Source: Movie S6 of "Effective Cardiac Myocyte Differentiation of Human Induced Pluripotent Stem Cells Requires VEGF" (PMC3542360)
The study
The authors test a monolayer protocol on two hiPSC lines of different origin. Confluent cells on Matrigel get Activin A and BMP-4 for 24 h, then VEGF for 72 h, then RPMI1640 with complete B27, changed every 2-3 days. They then examine gene expression, proteins, electrical activity and behaviour of the cultures.

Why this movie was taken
It is the last of three time points filmed for the line PCBC16iPS, reprogrammed from neonatal human dermal fibroblasts with non-integrating Sendai virus (transgene-free). The culture is roughly three weeks after the start of differentiation (estimated from the text). It is a single colour view that appears to be transmitted light; no fluorescent marker is mentioned for it. Magnification is given as 25x; there is no scale bar, clock or stated frame interval. The black side bars are only video borders.

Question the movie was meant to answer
Does the cell layer at this stage show any movement of its own, and if so, where in the field, how far and with what timing?

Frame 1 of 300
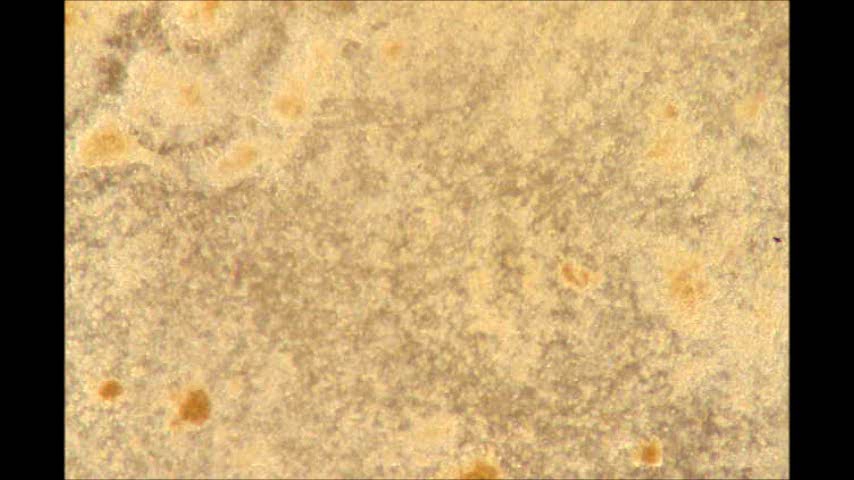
About three weeks after Activin A and BMP-4 pushed them toward mesoderm, these hiPSC descendants form a continuous, crowded sheet on Matrigel; the fine mottling from edge to edge, with no bare substrate and few resolvable cell outlines, suggests cells piled several layers deep. In one corner the tissue rises into smooth mounds separated by darker furrows, probably where cells have heaped up or pulled together. The compact, dense bodies scattered over the sheet are probably clumps of rounded or dying cells resting on it or partly embedded; nothing here identifies them or any other cell type, since the contrast is only thickness and scattering.

In cardiac myocytes generally, a membrane action potential lets calcium in through L-type channels, the sarcoplasmic reticulum releases more, and sarcomeres shorten until calcium is pumped away. Immature human cardiomyocytes often fire spontaneously, and gap junctions spread each beat so that neighbours shorten together, dragging passive cells along.

The movie asks whether this sheet does that unprompted. One still cannot distinguish rest from contraction, so this is the reference position. The dense clumps are useful natural markers: local, repeated displacement with recoil would indicate beating, whereas uniform shift of everything would suggest stage or fluid motion.

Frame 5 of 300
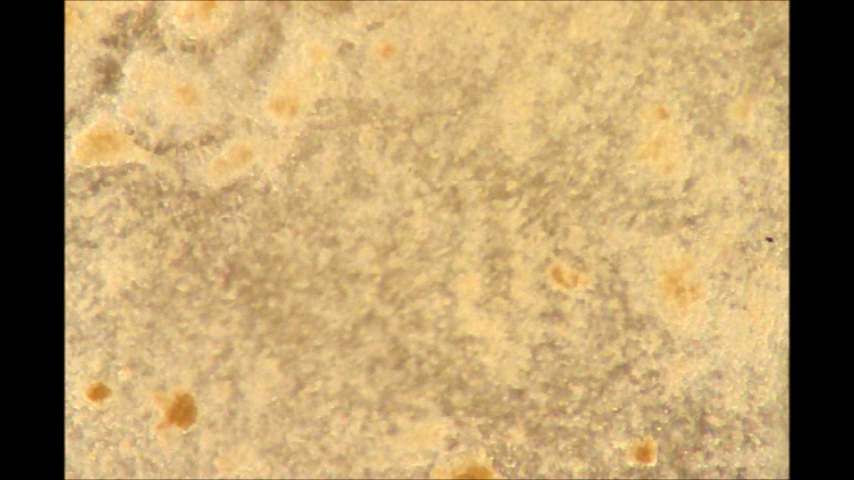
The sheet is now deforming, which a moved stage alone cannot explain. Every landmark travels the same way, and the mounds' own shift, about 0.6% of the field width, is probably a stage or camera displacement shared by everything. Relative to the mounds, the two dense clumps below them move away from the middle of the sheet by about 1.4% of the field width, the curved clump follows roughly two-thirds as far, and the clump near the opposite lower edge hardly moves. The gap between the dense and curved clumps widens by about 1%, so tissue between them is being stretched.

The displacement builds over successive frames and has not reversed. The two dense clumps also draw nearly 2% closer together, which fits cardiomyocytes shortening around them and dragging attached neighbours, probably through cell-cell junctions and shared matrix. Still, the clumps report only where tissue is carried, not which cells generate force. Recoil and repetition are needed to call it beating.

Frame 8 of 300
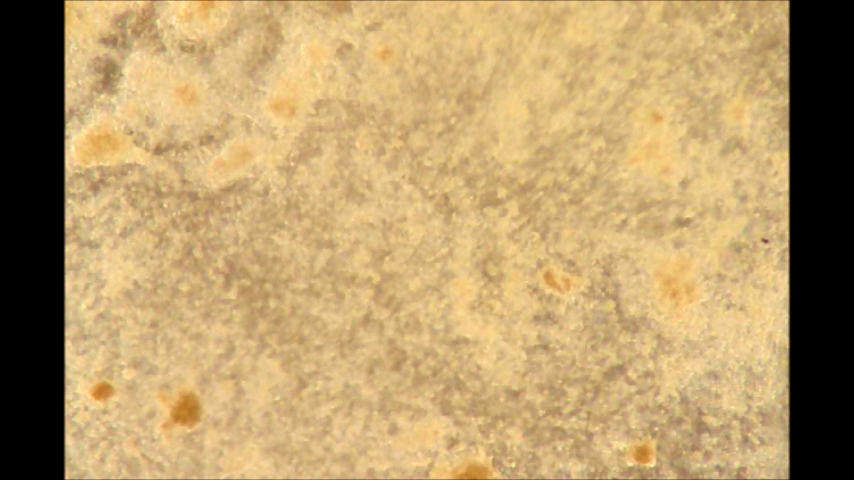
Contraction now reaches the middle of the sheet, which draws in while the first region to move is already letting go. The two dense clumps below the mounded corner reverse after frame 5 and recoil inward, whereas the curved clump and the markers beyond it keep moving toward them, faster than before. The gap narrows by roughly 3%, ending about 2% shorter than at frame 1. Most mounds and the clump at the far lower edge barely move, so drift of the stage or medium cannot explain this.

The tissue in the gap was slightly stretched at frame 5 and is now shorter than at the start, so cells there are probably contracting themselves rather than just being towed. Tissue near the far edge beyond the curved clump is meanwhile stretched by about 4% in area. Motion smear, strongest around the centre at first, reaches that side by the end. Together these suggest activation spreading away from the dense clumps, although slack being taken up could add to the delay. No marker yet shows a repeated cycle.

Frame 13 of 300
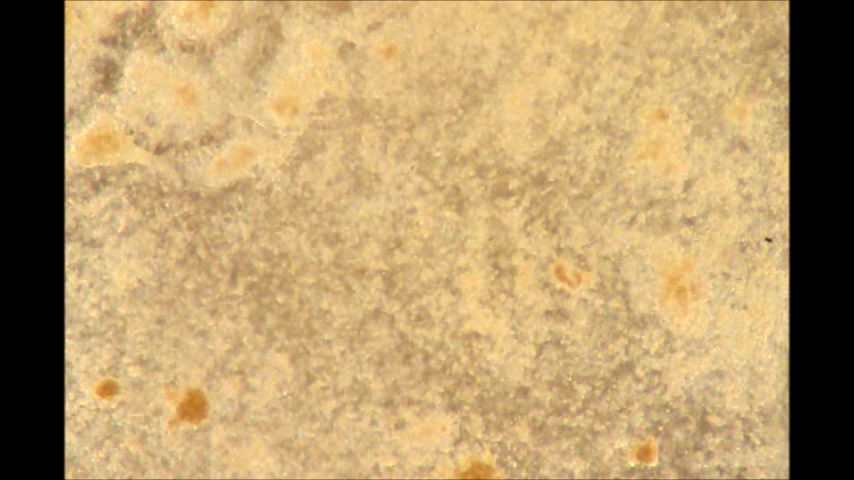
The sheet is recoiling, probably because contracting cells are now relaxing, and it does so in the order in which it moved. The dense clumps, already returning, keep recoiling and slightly overshoot their starting place. The curved clump reverses its inward travel, moving fast until about frame 10 and then slowing. The small clump far beyond it is still being drawn in at frame 9 and only then turns back. In cardiomyocytes generally, calcium removal lets sarcomeres release, while stretched matrix and neighbours pull the tissue back, giving such a decelerating return.

Because both sides now recoil the same way, with the curved clump travelling further, the gap reopens by only about 1%, roughly a third of the narrowing just seen. Tissue in the gap lengthens again, and the smear fades as the layer slows. Most mounds stay nearly still. The staggered turning points mean that regions are out of phase. A reversal fits a beat, but repetition is still needed to show rhythm.

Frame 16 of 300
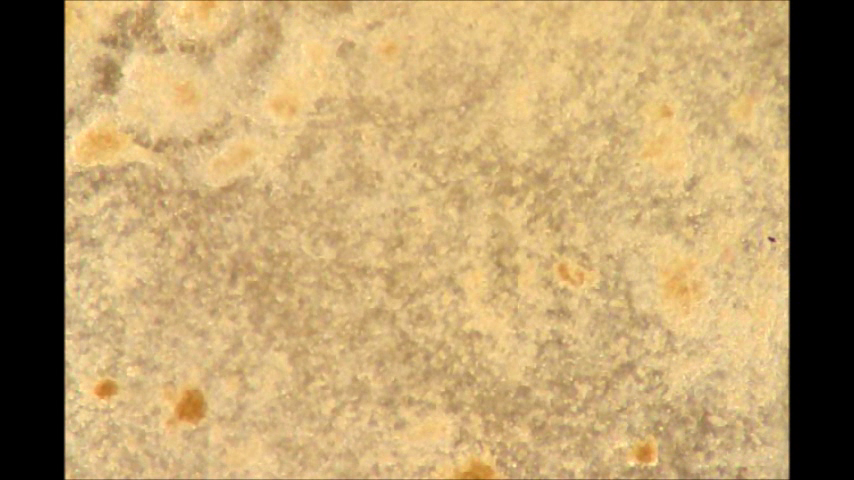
The main layer finishes relaxing just as one of the mounds contracts. From frame 14 the largest pale mound, the one with a small dense centre, pulls its rim inward from several sides, narrowing by about 3% by frame 16, with its lower rim moving most. This centripetal shortening occurs while the sheet around it is coming to rest, so the sheet is probably not dragging it; the mound seems to hold contractile cells with timing of their own.

In the sheet, the curved clump continues outward, early in the interval and then slowing, while the two dense clumps hold their overshoot and then edge the other way. The gap gains a further 1% or so and is back to its frame 1 length, as expected if matrix and neighbouring cells act as an elastic that restores resting length. The small clump on the far side travels at least as far as the curved one, whereas the clump near the far lower edge hardly moves, so coupling or anchorage differs within that flank. One complete shortening and return supports a beat; a second would be needed for rhythm.

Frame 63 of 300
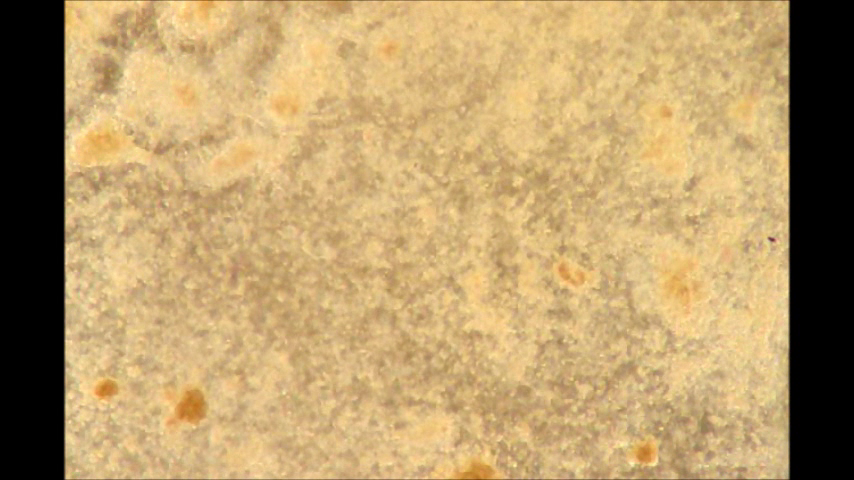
The cardiomyocyte sheet is beating rhythmically: three more cycles of about 15-16 frames fit between frames 16 and 63, and the last matches the first. Landmarks in the sheet end within about a pixel of their frame 16 positions, so the tissue recoils elastically with no lasting displacement or detachment.

The order within the cycle is the same. The two dense clumps swing outward first, peaking at frames 51-53, then return while the curved clump is still being drawn toward them, peaking near 54; the tissue beyond it peaks near 55. The gap first widens about 1%, then narrows to about 2% below rest. Tissue in the gap and then beyond the curved clump is stretched before it shortens below resting size, which passive drag alone explains poorly. This suggests activation travelling through gap junctions. Recurrence without mentioned pacing favours spontaneous firing; the beat rate remains unknown.

The large mound keeps another schedule. It holds its contraction until about frame 22, has relaxed by 26, and then stays slack while the sheet beats on, so most sheet beats probably fail to excite it.

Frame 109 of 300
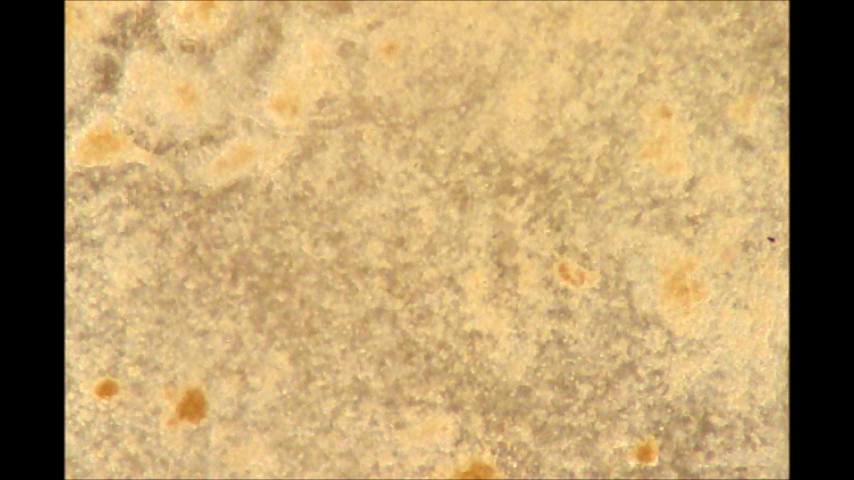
The cardiomyocyte sheet is keeping the same beat, with no sign of slowing, weakening or detaching. The cycle ending here again takes about 15-16 frames, and the landmarks return to their frame 63 positions.

The same side still leads, but what is delayed is the fast stroke, not the first movement. The dense and curved clumps begin creeping together near frame 95. The dense clumps make their fast stroke at 97-98 and peak at 99; the curved clump makes its own at 99-100 and peaks at 101; tissue beyond peaks around 101-103. The early creep is probably passive drag from the leading region, and the later stroke the arrival of activation, perhaps from a stable pacemaker site near or beyond the dense clumps. The curved clump's stroke takes about three frames and its decelerating return about seven, which fits brisk sarcomere shortening followed by slower calcium removal and elastic recoil.

The large mound contracts a second time, from about frame 75 to 86. That is 61 frames after its first, close to four sheet beats, so it may be only intermittently coupled to the sheet or have a slower pacemaker.

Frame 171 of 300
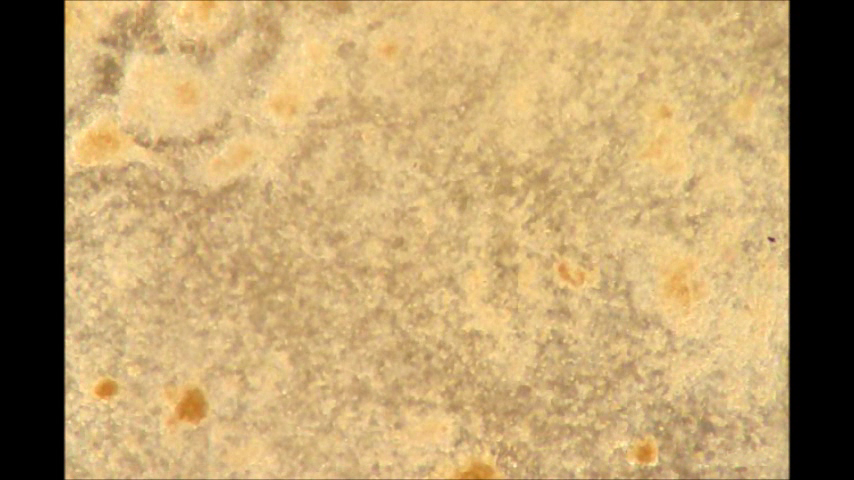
The cardiomyocyte sheet is in a steady rhythm: this cycle again takes about 15-16 frames, and its landmarks return to within about a pixel of their frame 109 positions. The 62 frames between hold four cycles with none skipped, so the pacemaking cells are probably firing regularly. In hiPSC-cardiomyocytes, coupled membrane currents and calcium release from internal stores govern this automaticity [PMC13466060].

The whole layer is nearly still at frames 156-158. The two dense clumps then swing outward, almost fully by frame 160, when the curved clump has been carried about 40% of its way; it peaks near 163, and the tissue beyond it near 164. Motion smear likewise lies closer to the dense clumps at 160 and around and beyond the curved clump at 163. A repeated one-way delay favours a fixed activation route, though mechanical drag contributes.

At frame 168, as the sheet relaxes, the large mound starts to contract again and is still shortened at 171. This comes about 93 frames, or six sheet beats, after its previous contraction. Intervals near whole numbers of beats hint that the sheet sometimes triggers it, but three events cannot exclude an irregular pacemaker of its own.

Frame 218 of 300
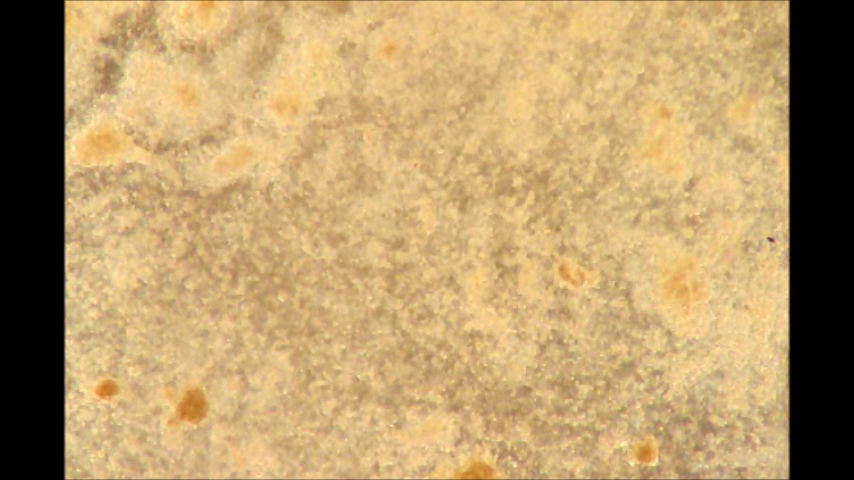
The cardiomyocyte sheet has kept both its rhythm and its mechanical state. Its landmarks are back within about a pixel of where they were at frame 171, and the 47 frames between hold three more beats. With none skipped, the thirteen cycles since frame 16 average about 15.5 frames each, which suggests a stable pacemaker.

Contraction follows the same route. The two dense clumps make their main swing outward between frames 205 and 208, while the curved clump, only towed so far, covers little more than half its distance. The curved clump makes its own fast stroke at 208-209, peaks at 210 and stays displaced until about 212, while the dense clumps have largely recoiled by 211. The tissue beyond peaks around 211-212, and the sheet is almost at rest by 216-218. This full recovery argues against a lasting contracture, fatigue or detachment.

The large mound reaches full contraction near frame 173, about 4% narrower than at rest, and relaxes by about 180. It does not shorten in the beat of frames 203-218. The mound thus contains tissue able to contract strongly but recruited only occasionally, which fits poor coupling to the sheet.

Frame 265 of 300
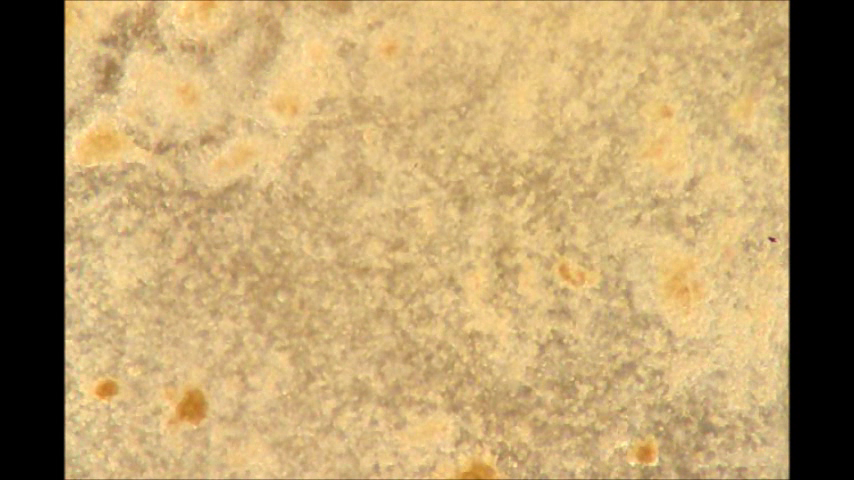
The cardiomyocyte sheet is unchanged in rhythm, path and recoil: its landmarks return to within a pixel or two of their frame 218 positions. The 47 frames between hold three more beats, as over the previous 47. Sixteen cycles since frame 16 average just under 15.6 frames each, so the pacemaking cells probably keep steady time.

The dense clumps peak again near frame 254 and have largely returned by 259. The curved clump peaks near 256, and tissue beyond it around 257, settling by 263-265. The lag between dense and curved clumps, about two frames, is roughly an eighth of a cycle. Control hiPSC-cardiomyocyte monolayers conduct at about 9-11 cm/s in one study [PMC7844414], so the lag could mean slow conduction through immature gap junctions or intermixed non-myocytes. However, scale and frame interval are unknown, and passive drag could add to it.

The large mound contracts alone once more, from about frame 231 to 243, some 64 frames or four sheet beats after the previous time. The sheet therefore shows no competing rhythm, but the mound does: either conduction into it is mostly blocked, or it has a slow pacemaker that cannot capture the sheet.

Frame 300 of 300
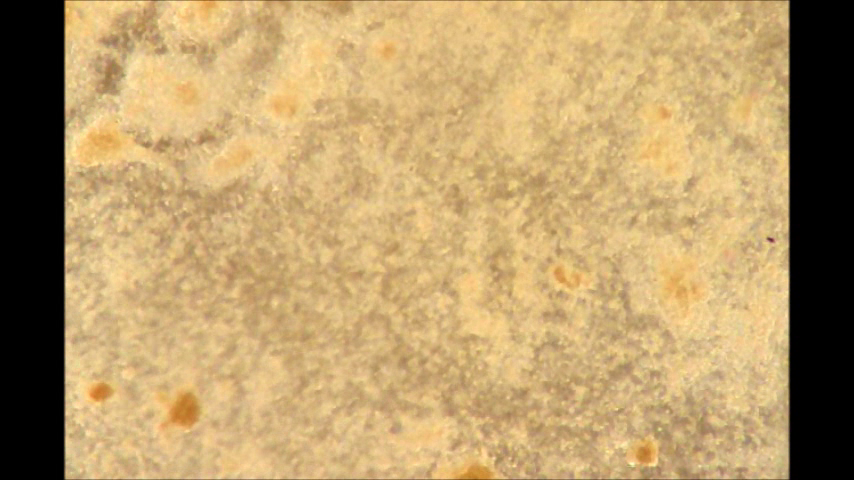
The recording ends with the cardiomyocyte sheet partway into another contraction, so most of the displacement since frame 265 is beat phase, not contracture; a drift of only about 0.1% of the field width is shared by all. The dense clumps peaked near frame 285, about 31 frames (two cycles) after frame 254. The curved clump peaked near 287 and recoiled fast, then more slowly, until about 296. Clumps beyond it peaked around 287-289.

After a brief near-rest, the next beat begins around 298. By 300 the dense clumps have covered most of their outward swing, the curved clump only about a third, and tissue beyond it less. The gap is widening again, by just under 1%.

The large mound is contracted too. It began near frame 294, before the sheet's new beat, and is close to its maximum at 300, about 63 frames or four sheet beats after its previous onset. The culture thus moves on its own with two schedules: a regular sheet, probably driven by one stable pacemaker with slow spread, and a mound recruited or firing far less often. Calcium or voltage imaging would be needed to tell blocked conduction from a separate pacemaker.

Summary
This hiPSC-derived layer behaves as a beating cardiomyocyte sheet, although no marker here identifies the cells. Probably, pacemaking cells fire spontaneously, calcium makes coupled neighbours shorten, and stretched matrix and passive cells pull the tissue back.

Movement is visible from frames 1-5, but part of that early shift (about 0.6% of the field width) was shared by all landmarks and never recovered, so it is probably a stage or camera displacement. The beat itself is already under way then and repeats to the end: 19 contractions about 15.6 frames apart, none skipped, with a twentieth starting at frame 300.

In each beat examined closely, the two dense clumps peak first, the curved clump about two frames later, then the tissue beyond it (frames 51-55, 99-103, 160-164, 208-212, 285-289). The curved clump is towed slowly at first, then makes a fast stroke and a slower return. Positions nearly match at frames 63 and 218, so no lasting contracture or detachment appears.

One large pale mound keeps a different schedule. It contracts toward its own centre only five times, starting near frames 14, 75, 168, 231 and 294, for about 11-12 frames each where the end is seen.

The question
Yes: the layer moves on its own, rhythmically and regionally. The movie answers whether, where and relative timing clearly, but distance and rate only partly. The band from the dense clumps through the centre to the tissue beyond the curved clump swings most: about 1.5% of the field width at the larger dense clump, 2% at the curved clump and up to about 2.5% in the centre. The far lower edge moves about 0.3%, and most mounds less or little more. The gap widens 1%, then narrows to about 2% below rest. Frames 49-63, 156-171, 203-218 and 285-300 show this best. About every fifth frame repeats the previous picture, so timings are good to about one frame. Without scale or frame interval, micrometres and beats per minute are unavailable. Spontaneity rests on no pacing being mentioned.

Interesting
First, the regional lag recurs in the same order, about an eighth of a cycle from dense to curved clump, and grows smoothly across the field. Slow conduction from a stable pacemaker site probably sets it, with mechanical drag added. I am confident of the lag, less of its cause. Optical voltage mapping, with and without blebbistatin to stop contraction, would separate these.

Second, tissue ahead of the contraction is stretched before it shortens. The centre gains about 1% in area, then loses about 5%; tissue by the far edge is stretched 3-4% and barely shortens, so it may be largely passive. In dyssynchronous hearts, early-activated muscle likewise prestretches late-activated muscle [PMC4512705]. I am confident of the pattern, moderately so of the mechanism. Calcium imaging with strain mapping would show whether stretch precedes local activation.

Third, the large mound contracts once per four to six sheet beats, at intervals close to whole numbers of beats and always as the sheet nears rest. This could be blocked conduction with occasional beats getting through, triggering by stretch, or a slow separate pacemaker; five events cannot decide. Calcium imaging, pacing the sheet at other rates, then staining for cardiac troponin T, connexin 43 and vimentin in the same field, would distinguish them.

